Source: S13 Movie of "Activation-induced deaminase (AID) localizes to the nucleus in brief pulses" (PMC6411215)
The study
Activation-induced deaminase (AID) is an enzyme that deaminates DNA, diversifying immunoglobulin genes and erasing methylation marks, and it can also damage the genome. Its location had mostly been studied in cell populations, so the authors tag it with fluorescent proteins and follow single living human cells by time-lapse microscopy.

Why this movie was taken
It is one of two movies in which AID is followed together with P53, a regulator of the response to DNA damage and other stresses. The cells are GM639, an SV40-transformed human fibroblast line, transfected with both AID-mCherry (red) and P53-GFP (green); yellow or orange means both signals overlap. Cells grow on a glass-bottom dish at 37°C and 5% CO2 on a DeltaVision microscope. No drug or DNA-damaging treatment is described for this movie. Single merged view, one frame every 10 min for 24 h (about 144 frames). No clock or scale bar is visible in the frames seen.

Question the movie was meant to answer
Where are AID and P53 within individual cells over a day, do their levels or locations change, and is there any relation between the two?

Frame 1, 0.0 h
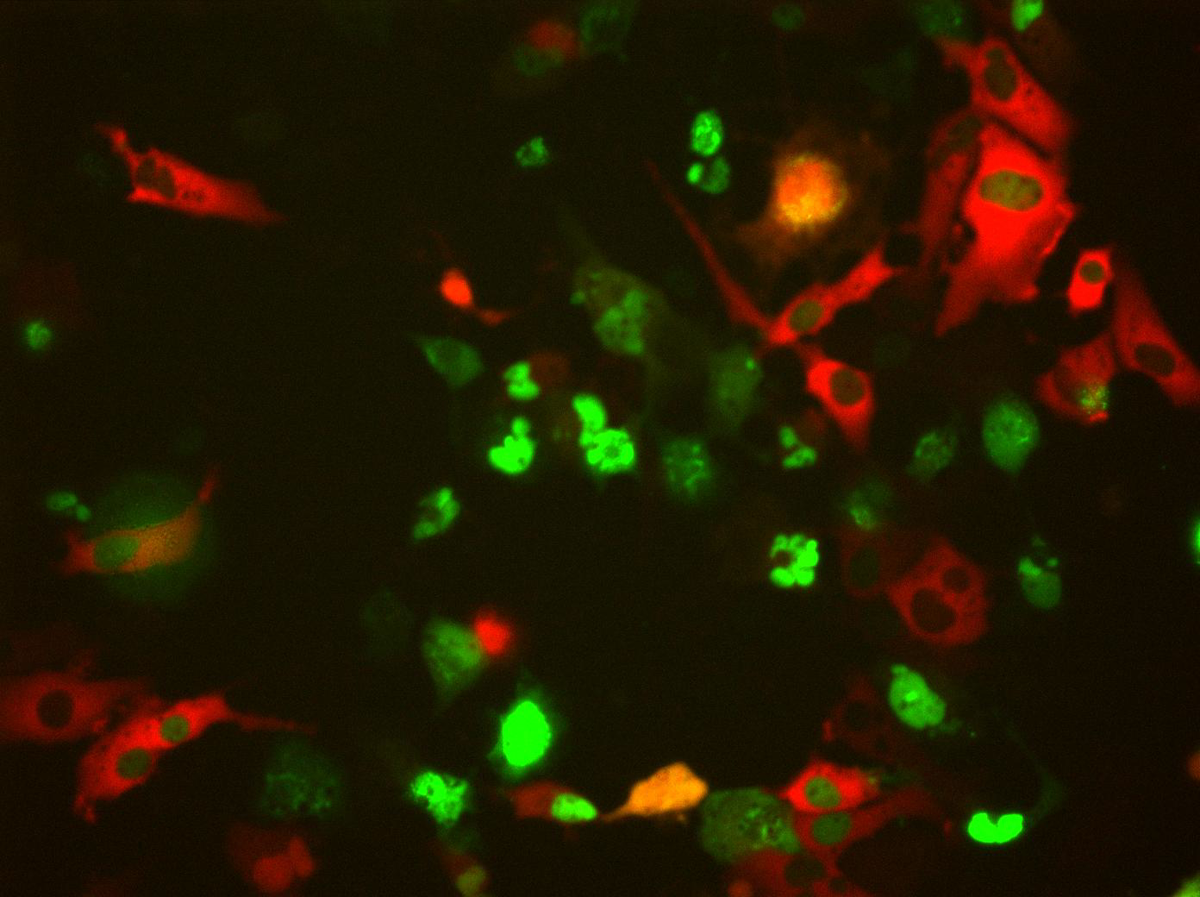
These SV40-transformed fibroblasts carry two tagged proteins that are normally held in different compartments. AID can enter the nucleus, where its DNA substrate lies, but work in other cells shows that CRM1-dependent export and cytoplasmic retention keep most of it outside, and that nuclear AID is degraded faster. P53 is a nuclear transcription factor, normally kept scarce by MDM2. In SV40-transformed cells, large T antigen typically binds and stabilises it, so abundant P53 here need not signal damage. The movie asks whether either protein changes level or compartment over a day, and whether the two changes are linked.

At the start, most AID-positive cells are spread or spindle-shaped and exclude AID-mCherry from the nucleus, as expected if export dominates. Several of these nuclei hold modest P53-GFP, so the two proteins coexist in one cell while staying apart. The strongest P53 signal is mostly in cells with little AID, which may reflect uneven plasmid uptake and expression as much as regulation. Many of these P53-rich nuclei are lobed or clustered into bright pieces, suggesting abnormal division or apoptosis. A few cells break the pattern: in one rounded cell and one tapered cell the signals overlap with no clear nuclear exclusion, perhaps through AID entry, lost compartment integrity or, in the rounded cell, overlap through its thickness.

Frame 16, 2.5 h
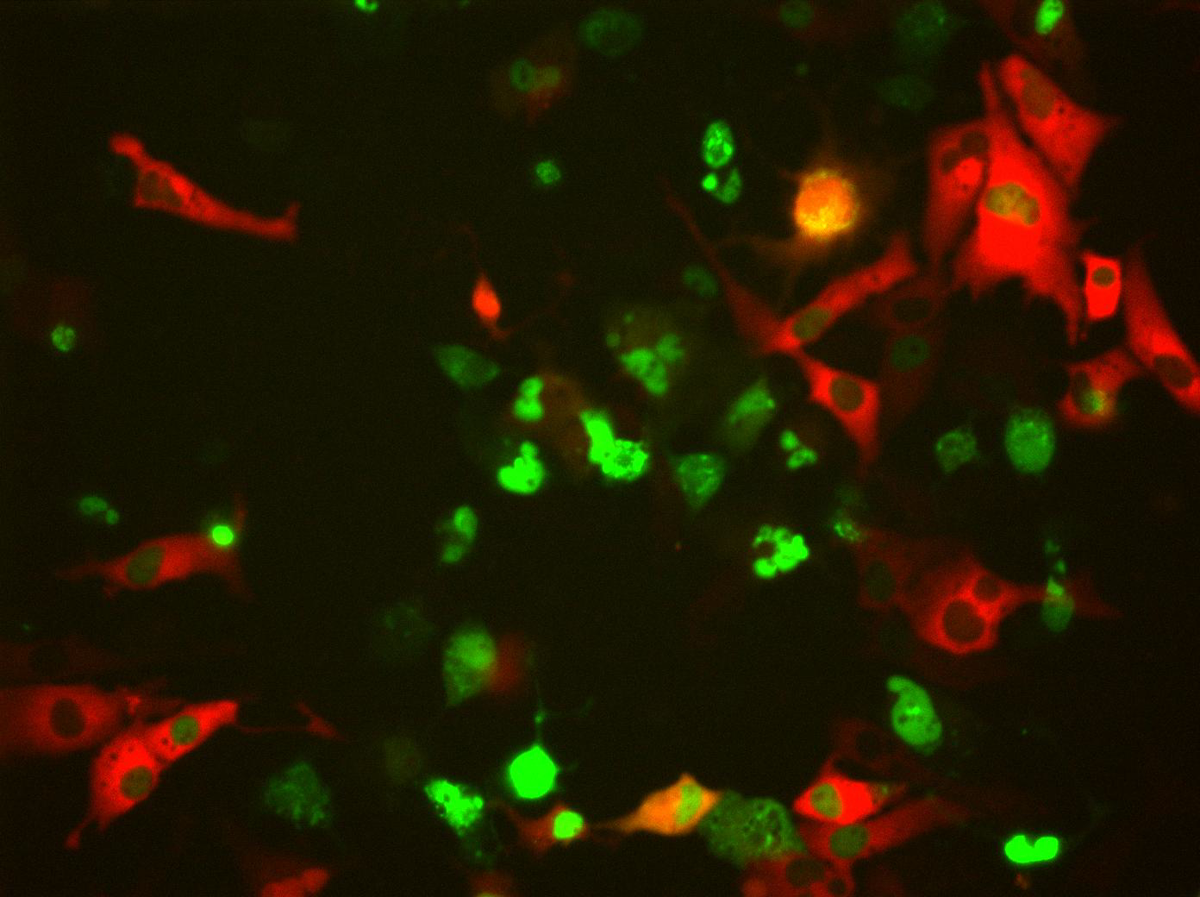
The tapered cell that first showed AID and P53 overlapping regains a nuclear boundary. Within 20 to 30 minutes a P53-rich nucleus becomes distinct from a cytoplasm that holds both proteins; the contrast fades once near 1.2 h, returns by 1.5 h, and nuclear P53 is brighter by 2.5 h. Resealing of a breached nuclear envelope, followed by AID export and P53 import, would give this sequence. Flattening may instead have exposed a nucleus previously hidden by overlying cytoplasm; no division is seen.

Most other AID-expressing cells move and reshape while keeping AID outside nuclei containing P53, so modest P53 does not by itself bring AID in. The rounded double-positive cell contracts but stays mixed. A strongly P53-positive cell rounds up, leaving a thin process, probably through detachment or stress. Many lobed P53-rich nuclei keep their form, suggesting lasting nuclear abnormality or already-dead remnants rather than fragmentation now under way.

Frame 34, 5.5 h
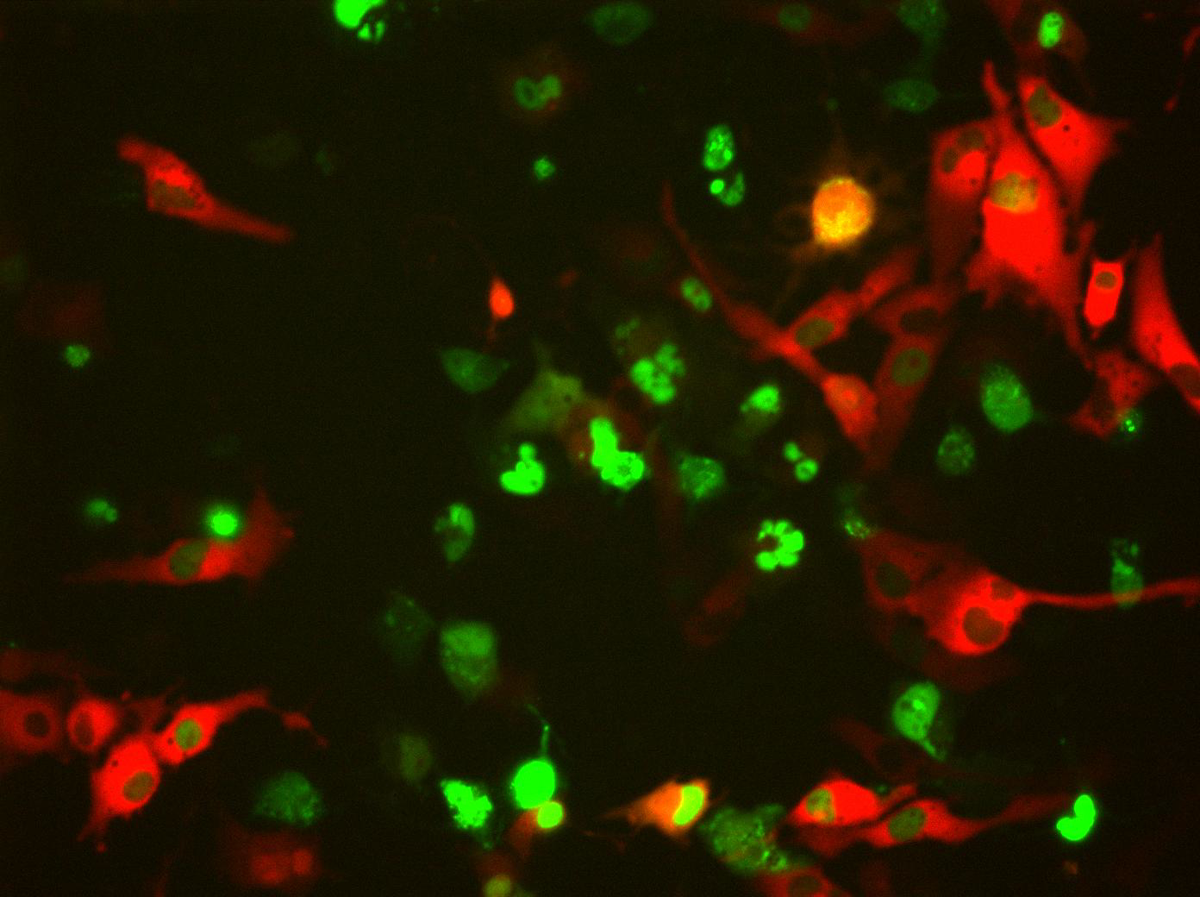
One AID-expressing fibroblast at the edge of the lower-left group divides, temporarily mixing its compartments. AID-mCherry fills the nucleus at 3.7 h, before the cell rounds; two round daughters are present at 4.5 h, and both exclude AID again by 5.0–5.5 h. Nuclear envelope breakdown and reassembly, followed by export, would explain this.

A different cell, below the spindle-shaped cell near the centre, loses nuclear exclusion between 5.3 and 5.5 h. AID jumps to about 1.3 times its cytoplasmic level over the nucleus, without rounding, while nuclear P53-GFP falls slightly and stays sharply outlined. AID moving in as P53 slips out suggests a transient breach of the nuclear envelope; regulated AID import or early mitosis remain possible. The spindle-shaped cell itself had a partial AID entry at 2.8 h, also with a small P53 dip.

In the central cluster, a lobed P53-rich nucleus gives way between 4.0 and 4.3 h to P53-GFP spread through an irregular, flattened cell, which persists. Its abnormal nucleus probably ruptured too. The tapered cell meanwhile keeps strong nuclear P53 with AID largely outside.

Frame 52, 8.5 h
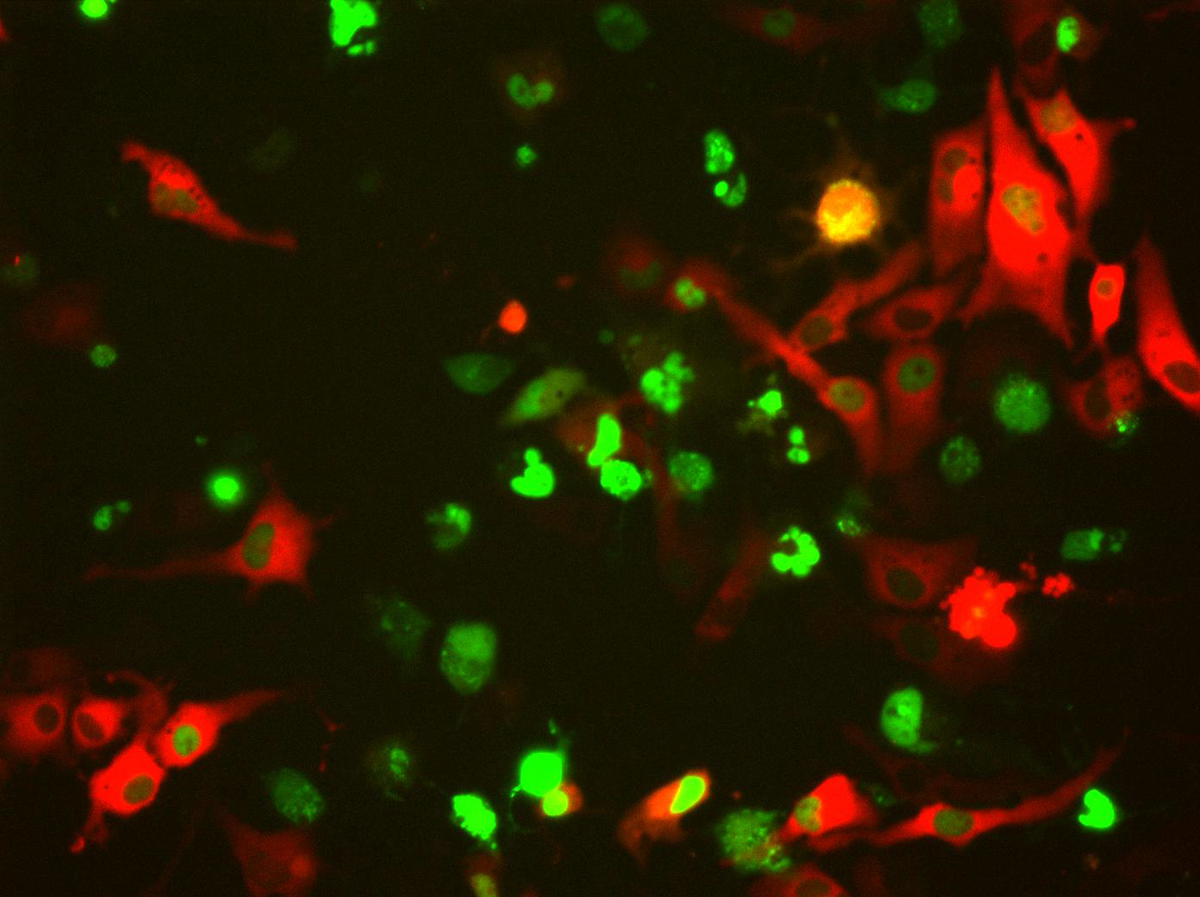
Brief nuclear entry of AID recurs and is accompanied by loss of P53 from the same nucleus. The cell that admitted AID at 5.5 h excludes it again by 5.7 h, without rounding or dividing, and its slightly lowered P53-GFP recovers within about an hour. The spindle-shaped cell above then lets AID in at 6.2 h and again at 7.5–7.7 h. In the second event AID equalises across the nucleus, nuclear P53 falls by about two thirds relative to the cytoplasm, and cytoplasmic P53 rises; AID exclusion returns by 7.8 h but P53 recovers only partly by 8.5 h. Two proteins crossing in opposite directions fits transient nuclear envelope rupture, which in other cells can last minutes to an hour before repair [PMC8750110], better than AID import alone. Envelope markers would be needed to prove it.

A binucleate, AID-rich cell with a long process dies abruptly, apparently by apoptosis. It is still spread, with AID outside its nuclei and little P53, at 6.5 h; by 6.7 h it has contracted and blebs cover it, probably driven by caspase-activated actomyosin. No P53 rise precedes this, and the cause is unknown.

The central cell with dispersed P53 becomes spindle-shaped and its P53 begins to gather on one side, so it survives and may be re-importing P53.

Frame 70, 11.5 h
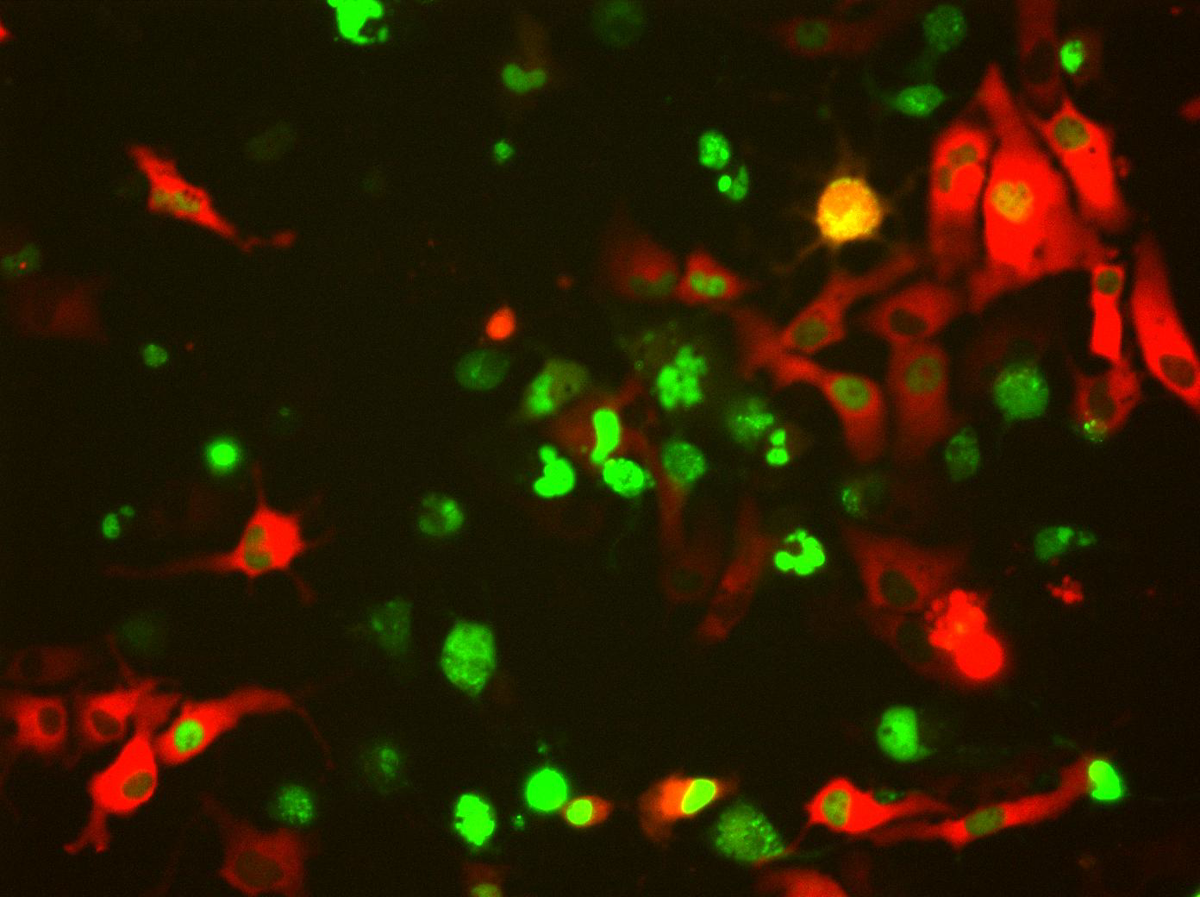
Several spread cells briefly lose nuclear exclusion of AID. The AID-rich cell to the right of the large AID-rich pair shows partial entry at 8.5–8.7 h and again at 11.0 h, and the spindle-shaped cell equalises AID at 9.5 h; each excludes it again within about 20 minutes. A dimmer neighbour below has smaller entries at 9.2 and 11.3 h. Nuclear P53-GFP dips slightly in most of these events and never rises, which supports a short-lived leak through the envelope rather than P53-driven entry.

The dying AID-rich cell moves from blebbing to ballooning. From 8.5 to 11.5 h its blebs merge into a large smooth sphere, probably because ion control and the cortical cytoskeleton are failing and water enters. AID-mCherry stays bright inside, so the membrane has not fully lysed.

A compact P53-rich cell to the right of the central cluster disintegrates. Its faint cytoplasm retracts and blebs at 8.5–8.7 h, then P53-GFP spreads into a dim, speckled remnant by 10 h, probably through death and leakage. In the spindle-shaped central cell with dispersed P53, the signal instead re-forms two bright lobes by 11.5 h, so its nucleus apparently resealed and re-imported P53. The tapered cell still keeps AID largely out of its P53-rich nucleus.

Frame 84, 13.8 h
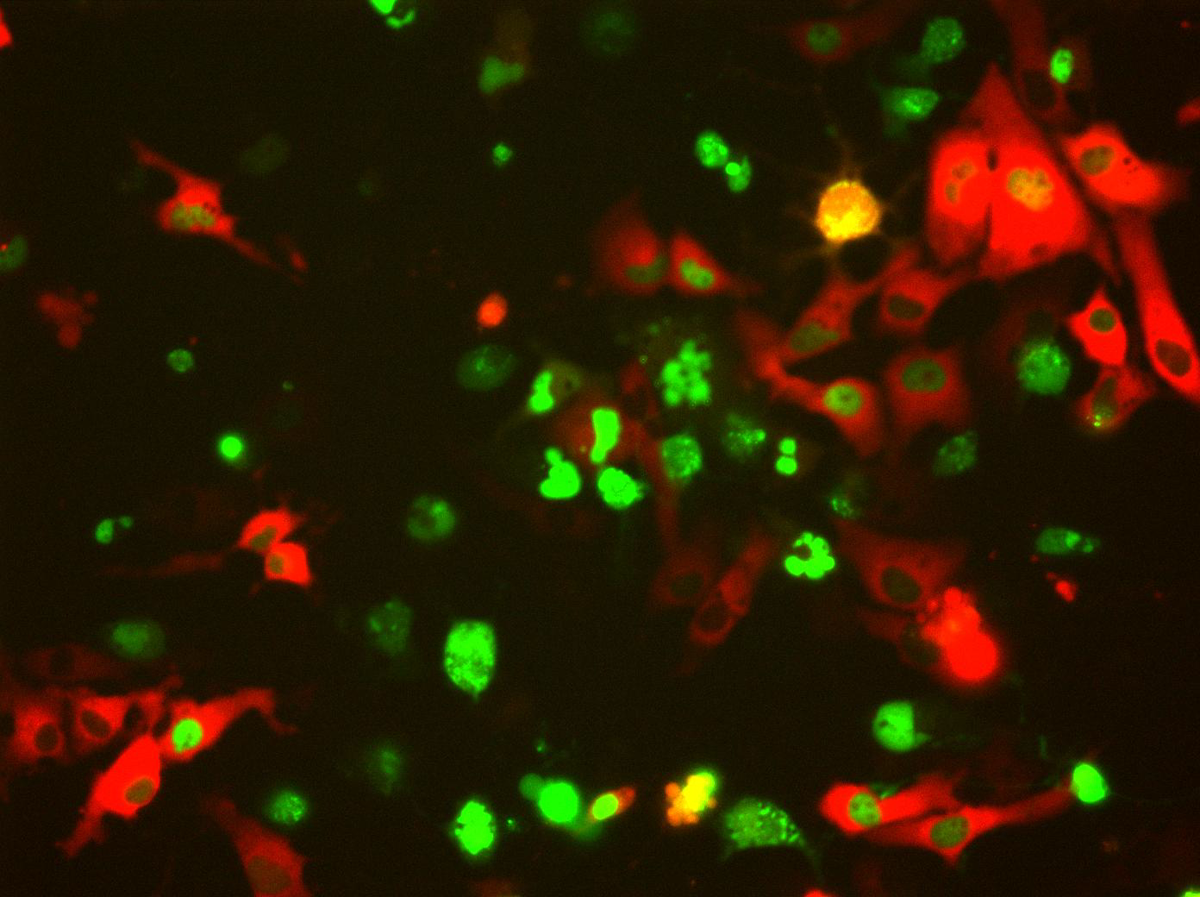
A strong nuclear entry of AID occurs in the AID-rich cell to the right of the large AID-rich pair, which had partial entries at 8.5–8.7 and 11.0 h. It excludes AID-mCherry at 13.2 h, AID fills its nucleus to cytoplasmic level at 13.3–13.5 h, and exclusion is back by 13.7 h. It neither rounds nor divides. At the same moment nuclear P53-GFP falls from about four to two times its cytoplasmic level, the nucleus shrinks and cytoplasmic P53 rises; P53 is still low at 13.8 h. This two-way leak points to transient nuclear envelope rupture, with AID then exported and P53 re-imported slowly, rather than selective AID import.

The star-shaped AID cell at left divides: round by 12.0 h, split by 13.0 h, with both daughters excluding AID by 13.5 h. This repeats the mixing and re-sorting of the earlier mitosis.

Two cells apparently undergo apoptosis. The tapered cell, whose nuclear P53 had climbed over the first hours and stayed high, collapses between 12.2 and 12.3 h into AID-filled blebs around P53. A faint AID cell at far left, with little P53, contracts at 13.0 h and fragments. Strong P53 may contribute to the first death, but visible P53 is not required for every death.

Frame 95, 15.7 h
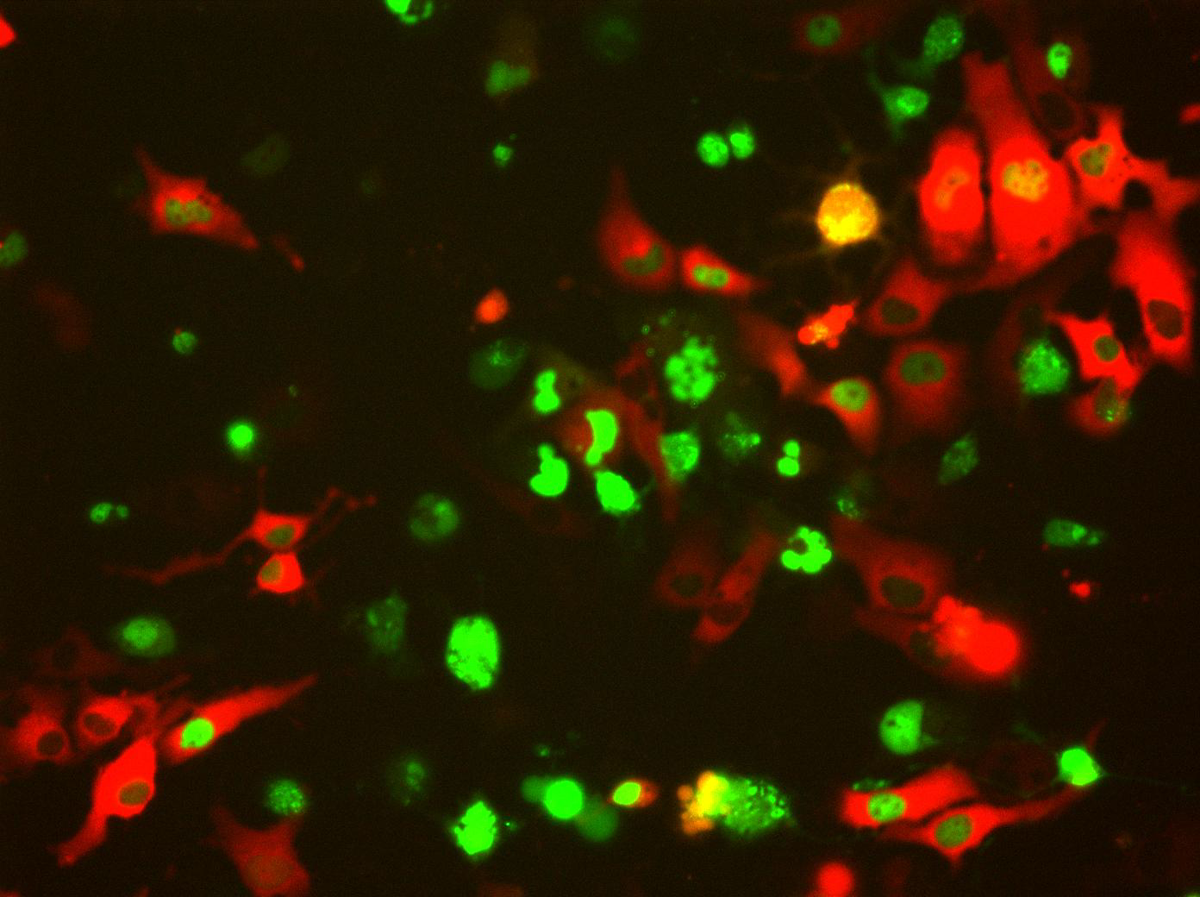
The spindle-shaped fibroblast near the centre, which had admitted AID to its nucleus several times up to 9.5 h, dies abruptly, probably by apoptosis. It is spread and excludes AID-mCherry at 14.2 h, contracts at 14.3 h, and by 14.5 h has collapsed into a small, irregular body with AID throughout and bright P53-GFP specks. The specks probably reflect nuclear condensation and fragmentation. Its nuclear P53 had only crept upward since 9.5 h, and no AID entry is seen just before collapse, so earlier entries may have damaged it but no direct trigger is visible.

Its lower neighbour, which first admitted AID at 5.5 h, does so again at 14.8 h. AID equalises across the nucleus while nuclear P53 falls by about a fifth and a faint P53 haze appears in the cytoplasm; AID exclusion is restored over about 30 minutes and P53 more slowly. This again fits a transient nuclear envelope rupture with survival.

The earlier far-left corpse loses most of its AID signal by about 14.5 h, probably leaking protein as its membrane fails, while the ballooned cell still retains AID. The daughters at left spread and send out long processes while keeping AID outside their nuclei. Near the bottom, a speckled P53-rich cell comes to abut the blebbed corpse; engulfment is possible but not shown.

